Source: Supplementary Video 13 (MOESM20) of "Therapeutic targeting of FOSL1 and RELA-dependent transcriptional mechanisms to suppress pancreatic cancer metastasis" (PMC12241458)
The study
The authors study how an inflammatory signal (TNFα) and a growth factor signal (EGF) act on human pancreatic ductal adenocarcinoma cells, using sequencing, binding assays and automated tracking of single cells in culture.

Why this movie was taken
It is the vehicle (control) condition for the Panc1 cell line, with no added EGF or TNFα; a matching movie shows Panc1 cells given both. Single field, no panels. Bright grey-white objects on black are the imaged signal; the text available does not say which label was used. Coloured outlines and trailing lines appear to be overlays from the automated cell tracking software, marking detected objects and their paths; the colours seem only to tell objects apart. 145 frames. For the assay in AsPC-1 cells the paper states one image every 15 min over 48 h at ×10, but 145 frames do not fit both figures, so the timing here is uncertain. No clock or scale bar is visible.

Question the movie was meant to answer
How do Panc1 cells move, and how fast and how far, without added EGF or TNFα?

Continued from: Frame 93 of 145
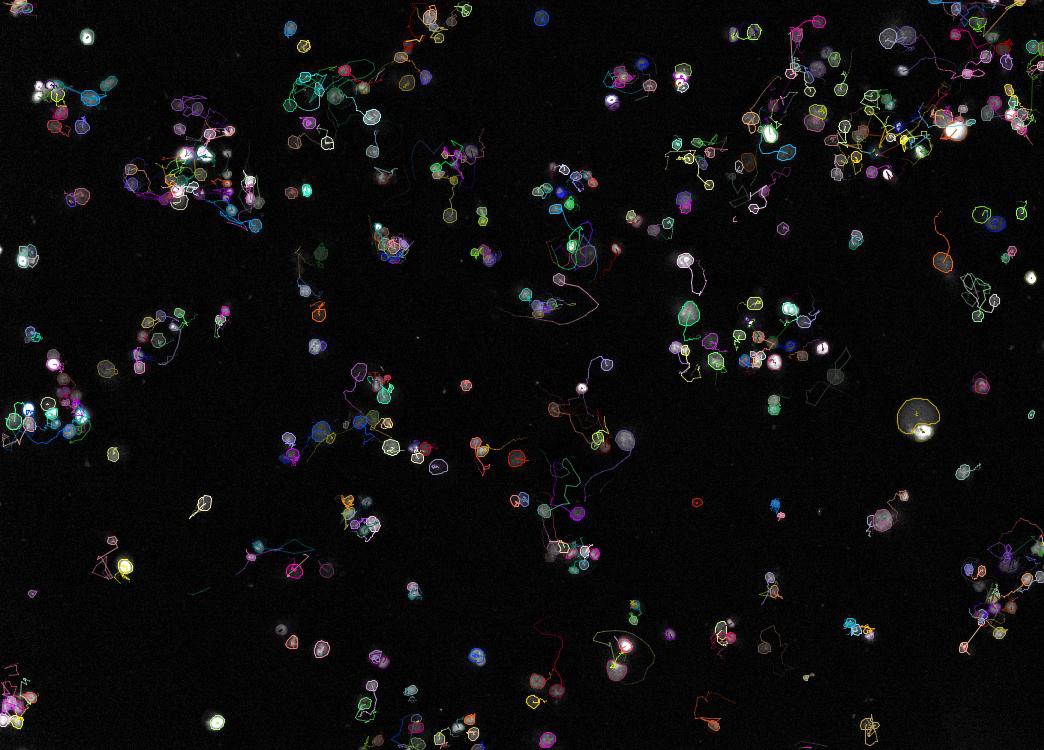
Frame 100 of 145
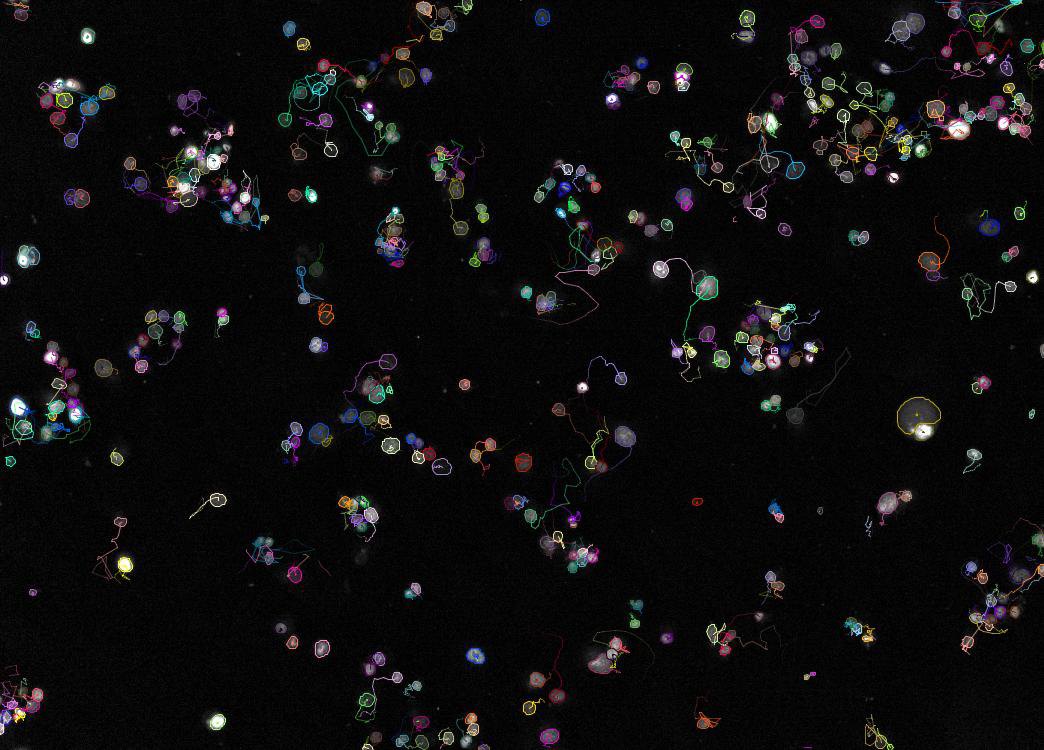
Chromosome segregation now goes wrong in two Panc1 cells of the right-of-centre cluster. The three-armed figure of the large dim nucleus opens into three separate bodies set in a triangle by frame 95, and these swell and dim in place through frame 100. A very bright neighbour becomes three-lobed at frame 95 and splits into three bright bodies at frame 98. Three compact, similar pieces that decondense fit tripolar anaphase better than apoptosis. In other cells, loss of p53 function impairs clustering of extra centrosomes and raises multipolar mitosis after tetraploidy (PMC3208627), so the mutant p53 of Panc1 is a plausible contributor.

Below centre, the two daughters of the formerly circling bright cell dim and round up beside the larger neighbour, and another cell there forms a bar by about frame 98 and is two by frame 100, an ordinary division.

Crawling continues alongside. The faint looping cell moves steadily away from the cluster, covering about three body widths nearly straight, so the same cell can loop, rest and run. The large cell left of that cluster also advances up and sideways, while its brighter neighbour bends the other way, so their different headings argue against shared flow. Near the centre, the cell that had turned back probably reverses once more and reaches a neighbour. The dying cell's balloon is unchanged, continuing to favour a sealed bleb.

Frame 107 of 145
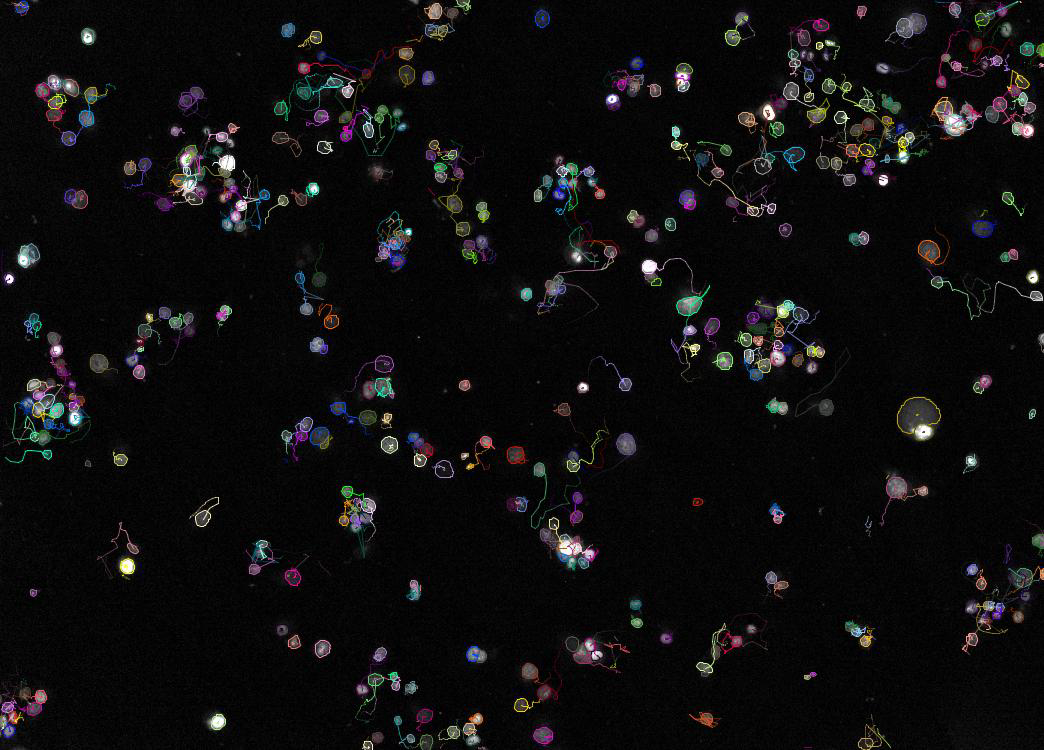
Panc1 crawling remains active, with leading edges again failing and re-forming. The faint looping cell ends its straight run and hooks back about two body widths, so that heading lasted only a few hours. The large cell left of the right-of-centre cluster turns back down, and a lower-left cell doubles back along its own route. Near the right edge, two cells move apart in opposite directions, again arguing against drift. Below centre, one cell crawls about three body widths up and away from a cluster, so contact does not hold it there.

The three bodies from each three-way division stay separate and keep swelling, which supports nuclei re-forming rather than debris. Left of centre, a bright bar at frame 105 has become two bodies by frame 107, an ordinary division.

The brighter neighbour of that large cell stops after its run and becomes compact and very bright by about frame 105, with a small body appearing beside it by frame 107. Rounding for mitosis or condensation during death could both do this, and the unequal second body is not a clear daughter. In the cluster below centre, bodies brighten strongly and their signal spreads into one mass, which leans toward dying or heaped-up cells.

The dying cell's balloon stays unchanged.

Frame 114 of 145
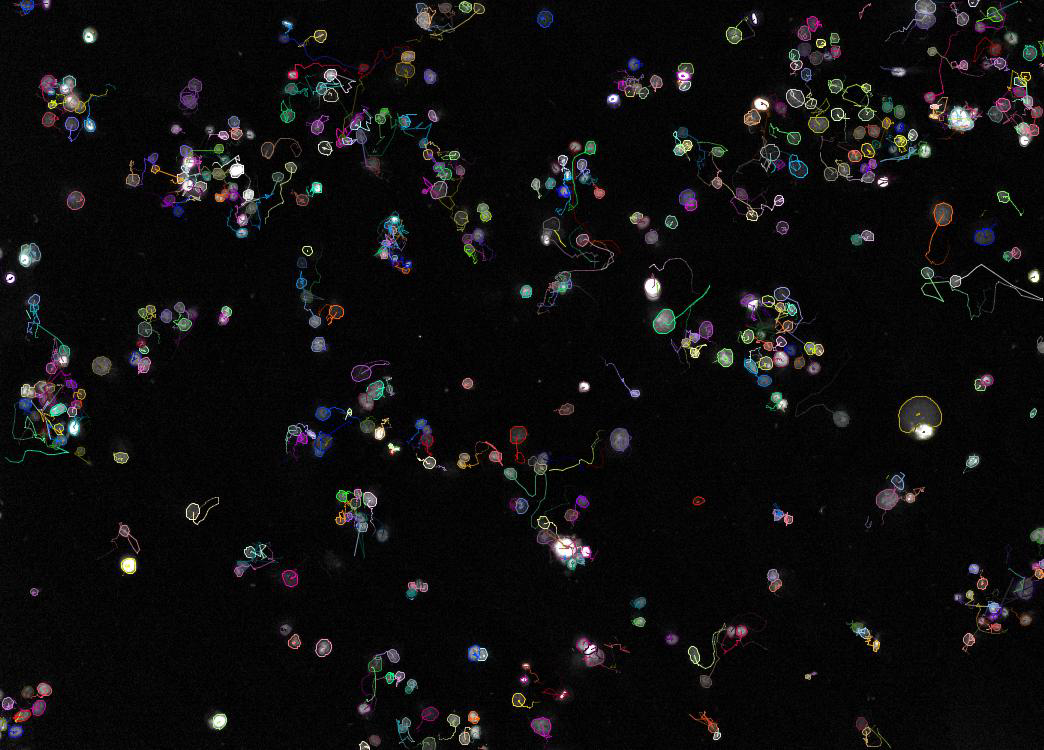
Panc1 cells keep crawling at baseline, mixing held headings with reversals. The large cell left of the right-of-centre cluster continues down and away in a nearly straight line for about a body width, so this leading edge survives. In the upper right, a large dim cell that had come down turns and crawls up again, while the faint looping cell drifts about one body width back toward the dying cell. Below centre, two neighbouring cells move the same way, the rear one taking roughly the place the front one left; following or shared contact could explain this, but so could chance.

The very bright neighbour of the large cell is now elongated and overlaps its small companion. It has been condensed for about nine frames without separate daughters, which makes an ordinary mitosis less likely.

Near the bottom, one body forms a bright bar in a dim rounded cell from frame 113, probably a metaphase plate. Left of centre, a large round nucleus collapses at frame 114 into a three-armed bright figure, like the cell that split three ways earlier, so another tripolar spindle is likely; its outcome is not yet visible. The balloon stays intact.

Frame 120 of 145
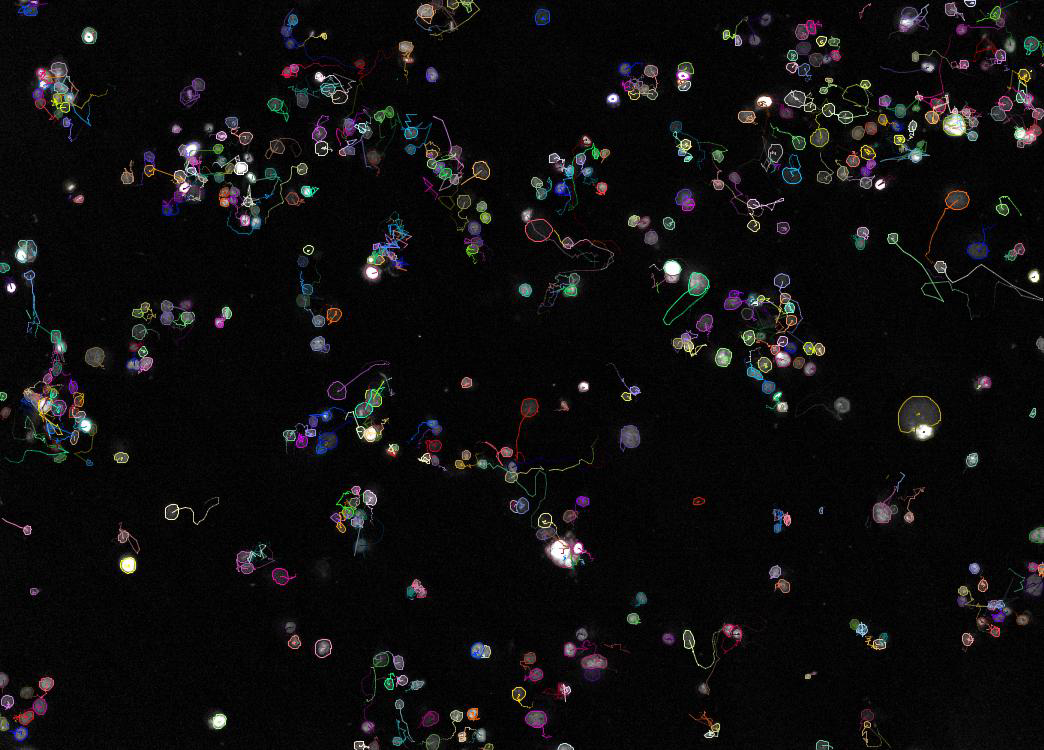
Panc1 cells keep switching between reversing and holding course. The large cell left of the right-of-centre cluster slows, then makes a tight U-turn and crawls up and to the right about two body widths, so its leading edge has probably been rebuilt on another side. Its very bright neighbour shifts the same way, with the faint companion still at its flank; dragging through contact is possible, but its fate remains unresolved.

Other headings last longer: below centre, a dim cell continues up and away from its neighbours, and the upper-right cell keeps climbing. Above and left of centre, a large dim cell crawls sideways out of a chain of cells, again showing that contact does not hold it.

In the cluster above centre, one body forms a bright bar at frame 117 and is two bodies by frames 118–119, and near the bottom the earlier bar splits into two at frame 117, so both complete division. Left of centre, the three-armed figure instead fails to separate and relaxes into one lobed body by frame 120. That would fit a multipolar mitosis abandoned before the chromosomes parted, though a fragmenting nucleus is not excluded. The dying cell's balloon is unchanged.

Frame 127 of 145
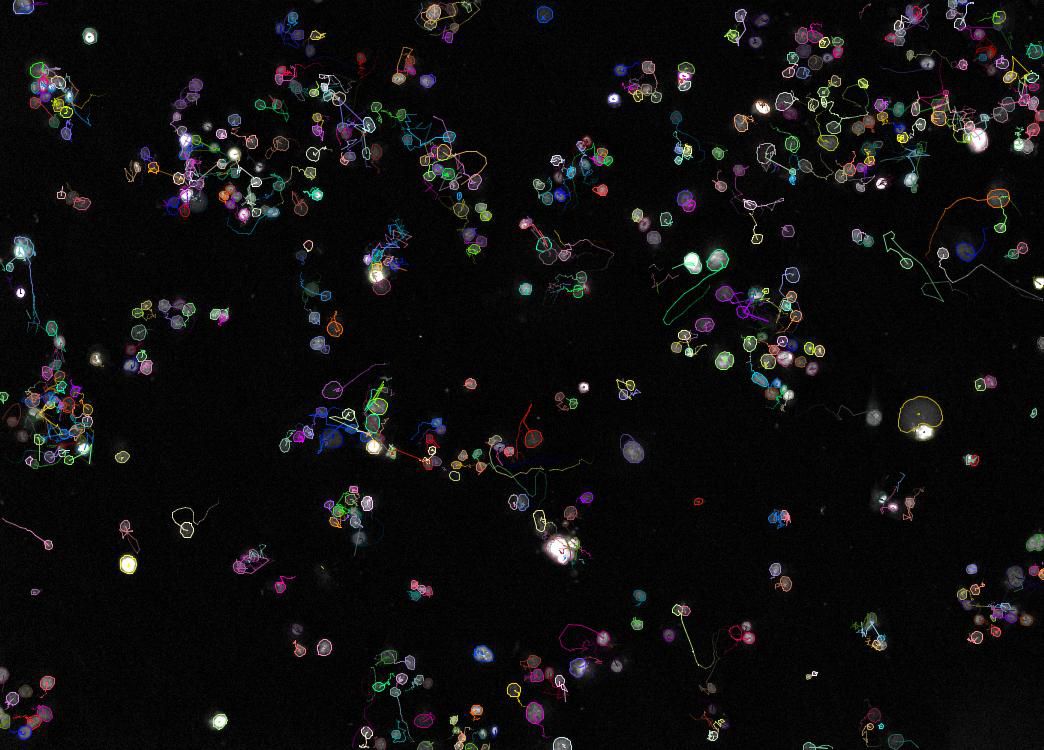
Panc1 leading edges keep collapsing and re-forming without added EGF or TNFα. The dim cell below centre, which had been climbing away from its neighbours, turns back about a body width, so that heading has ended. A small cell at the right climbs slightly, then doubles back. The large upper-right cell instead bends from its climb into a sideways run and reaches a smaller neighbour that is moving down, so opposed headings again rule out shared flow.

The large cell left of the right-of-centre cluster keeps going up after its U-turn, and its very bright neighbour again shifts with it. This repeat makes dragging or adhesive coupling more plausible. In the upper right, another very bright body shifts abruptly near frame 126, perhaps a loosely attached cell.

The faint looping cell crawls about two body widths toward the dying cell; its earlier retreat still argues against simple attraction. Below it, one cell divides: its nucleus condenses to a bright bar in a dim rounded cell by frame 124 and has split into two bright bars by frame 127. Near the lower right of centre, another bar splits in two at frames 121–122. The balloon persists.

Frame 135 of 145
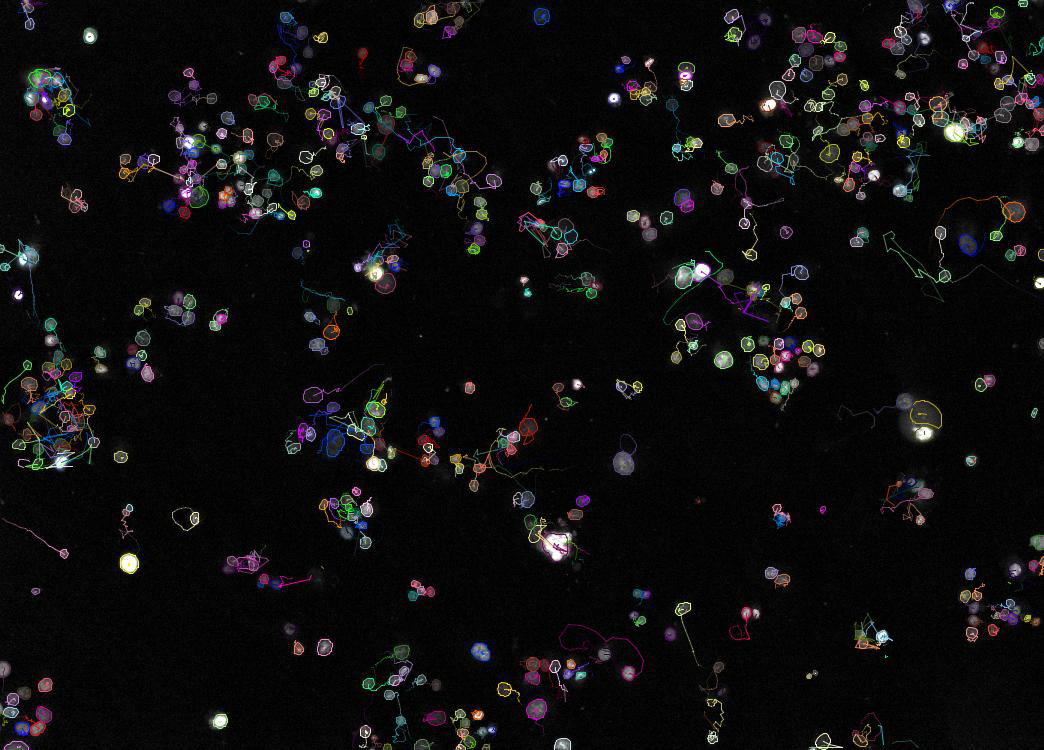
Baseline cells keep breaking and rebuilding their leading edges, and two encounters add detail. The large cell left of the right-of-centre cluster turns back, overlaps its very bright neighbour around frames 131–132, and emerges on the opposite side by frame 134. Rather than simply towing the bright body, it probably slides beneath or around it, so their coupling permits rearrangement.

The faint looping cell stretches into a brighter body with a dim lobe around frames 128–131, compacts, then reaches the dying cell's balloon by frames 134–135. Such stretching fits uneven cytoskeletal forces, though the lobe could be a bleb. The balloon, round and steady for some 60 frames, flattens just as the two touch while a broad dim halo remains. The match in timing suggests the crawling cell presses on or pulls it; collapse is not established.

Farther up on the right, neighbouring cells move in opposite directions. Within the right-of-centre cluster, a bright body forms a bar in frames 130–131 and splits into two at frame 132, and the pair then swells, so this is division rather than apoptosis; a body at the cluster's lower edge probably divides at the same time. At the left, a large isolated nucleus that had scarcely moved also forms a bar by frame 128 and is two by about frame 132.

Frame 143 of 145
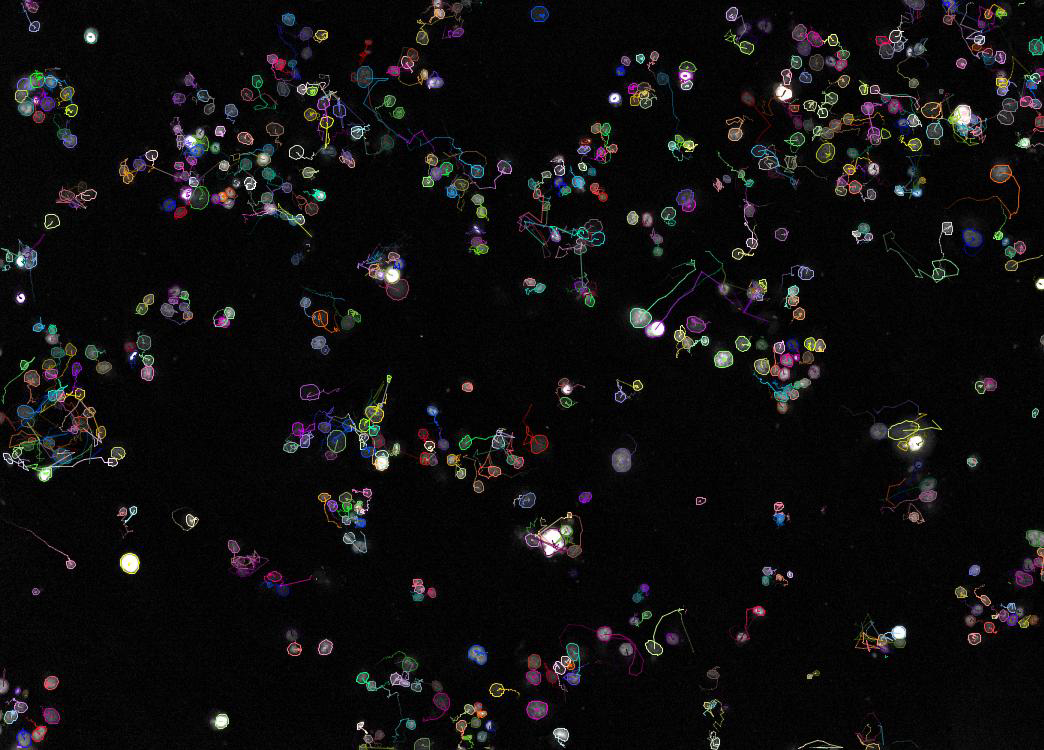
Near the end, Panc1 cells still sustain runs as well as turns without added EGF or TNFα. The large cell left of the right-of-centre cluster crawls about three body widths down and away, and its very bright neighbour takes a nearly parallel path beside it. After their earlier rearrangement, this restores the case for adhesive coupling or passive carriage. A dim cell they leave behind condenses to a small bright spot in a dim halo by frame 139 and stays so, either held in mitosis or dying. Above it, another cell forms a bar at frame 138 and is two daughters by frames 140–141.

Other cells change heading: the large upper-right cell turns upward after meeting its neighbour, and a cell near the bottom ends a climb and comes down about two body widths. Both leading edges have probably re-formed on a new side.

The faint looping cell crawls onto the edge of the dying cell's balloon, then backs off. The dying cell's bright body, fixed in place for some 60 frames, starts to shift only now, by about a body width, so the contact is probably mechanical, through adhesion or pushing. The balloon's outline becomes flatter and irregular while its dim signal spreads around the bright body without fading, so it is more likely tipped or deformed than ruptured.

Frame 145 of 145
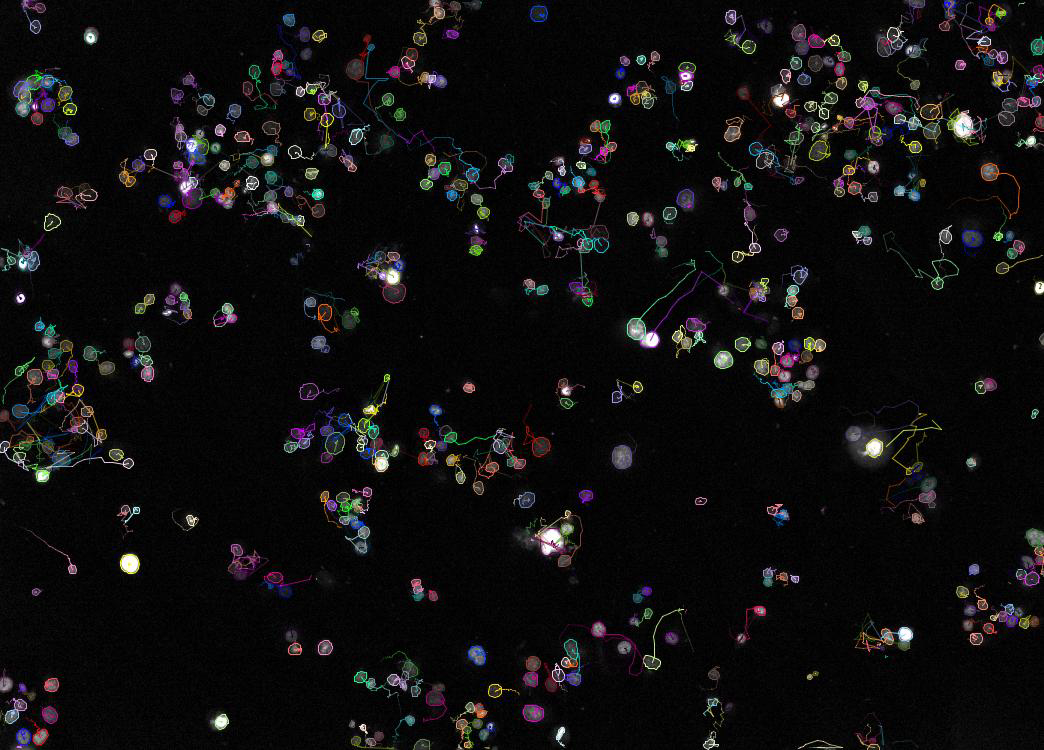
Panc1 cells finish the movie still crawling at baseline. The large cell left of the right-of-centre cluster and its very bright neighbour keep advancing down and left side by side, favouring coupling or carriage.

The dying cell's bright body jumps about three body widths in two frames toward the faint looping cell, which itself shifts nearly two body widths the same way. Even the best crawlers here need about six frames for three body widths, and the surrounding cells do not jump, so this is not crawling or drift. The dying cell has probably lost its grip on the dish and been pulled along by adhesion or tension between the two. The balloon is not gone: a rounded dim halo of about its former size and signal now surrounds the bright body, so it has been carried along and turned over rather than emptied.

Near the bottom, a rounded body narrows to a bright bar, probably a metaphase plate, but no daughters appear before the end.

Overall, without added EGF or TNFα, most cells stay local while a changing minority makes runs, pauses and reversals. Absolute speeds remain uncertain without a time or length scale.

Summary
Panc1 cells crawl and divide without added EGF or TNFα, probably driven by mutant KRAS, medium and self-made factors. The label behaves like chromatin, condensing to bars that split, so each body reports a nucleus while the protrusions stay unseen. At 15–20 min per frame, the movie lasts about 36–48 h.

A sparse population of singles and small groups (frame 1) soon contains a few crawlers among mostly local cells (frame 19, 4.5–6 h). Individual cells then switch between running, resting and reversing (frames 36–145), as expected if leading edges form and collapse spontaneously. The field as a whole does not drift. Contact often lets cells slide, leave or circle; one pair makes about a full turn in frames 36–48.

Two-way divisions recur throughout (for example frames 12–13, 51, 66–67, 79–80, 90, 130–132), and the number of bodies roughly doubles, so births exceed deaths unless many cells enter the field. Two cells split three ways (frames 93–98). One cell condenses and balloons (frames 56–65, 14–22 h), and its balloon lasts to the end.

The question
The movie partly answers it. Isolated cells typically shift only about a quarter of a body width in 8 frames, and about one 8-frame window in ten exceeds a full width, so runs are intermittent and made by a changing minority. Typical runs cover two to three body widths over 7–9 frames; among the fastest, about four are covered in 8 frames (55–63 and 99–107). If a body is about 15 µm wide, a guess, that is roughly 20–30 µm/h. Direction is only weakly remembered over about 1 h and almost lost within 3–4 h. Reversals (frames 25–36, 65–74, 114–120) keep net displacement well below path length.

Absolute speed is unsettled without scale or clock, and identity swaps corrupt tracks in crowded clusters. In the matching movie with EGF plus TNFα, isolated cells move about 1.4–1.5 times as far over 8 frames and somewhat straighter, but one field each makes this only suggestive.

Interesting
1. Two cells in the right-of-centre cluster form three-lobed chromosome figures and separate into three bodies that swell again (frames 93–107); a third, left of centre, forms a three-armed figure but relaxes into one lobed body (frames 114–120). Tripolar mitosis is well supported for the first two, less so for the third. Defective p53 raises multipolar mitosis in other tetraploid cells (PMC3208627), so this may reflect the background of Panc1. Test with centrosome and tubulin labels, and follow daughter survival.

2. A very bright body repeatedly accompanies one large cell, changes sides and ends beside it (frames 114–145). It could be a loosely attached, perhaps dying, cell being carried, or an adhesive partner. Co-movement is fairly certain, the mechanism is not. Large nuclei in general are not faster: among isolated cells size shows no positive link with displacement. Test with phase contrast, a viability dye, membrane labels and cadherin blockade.

3. The dying cell's balloon keeps its dim signal for about 80 frames (20–27 h). Its bright body stays fixed until a crawling neighbour touches it (frames 134–140), then jumps about three body widths toward that neighbour at the end. Persistence and movement are clear; sealing and towing are moderately supported. Test with propidium iodide, annexin V, caspase or MLKL inhibition, and a neighbour membrane label.

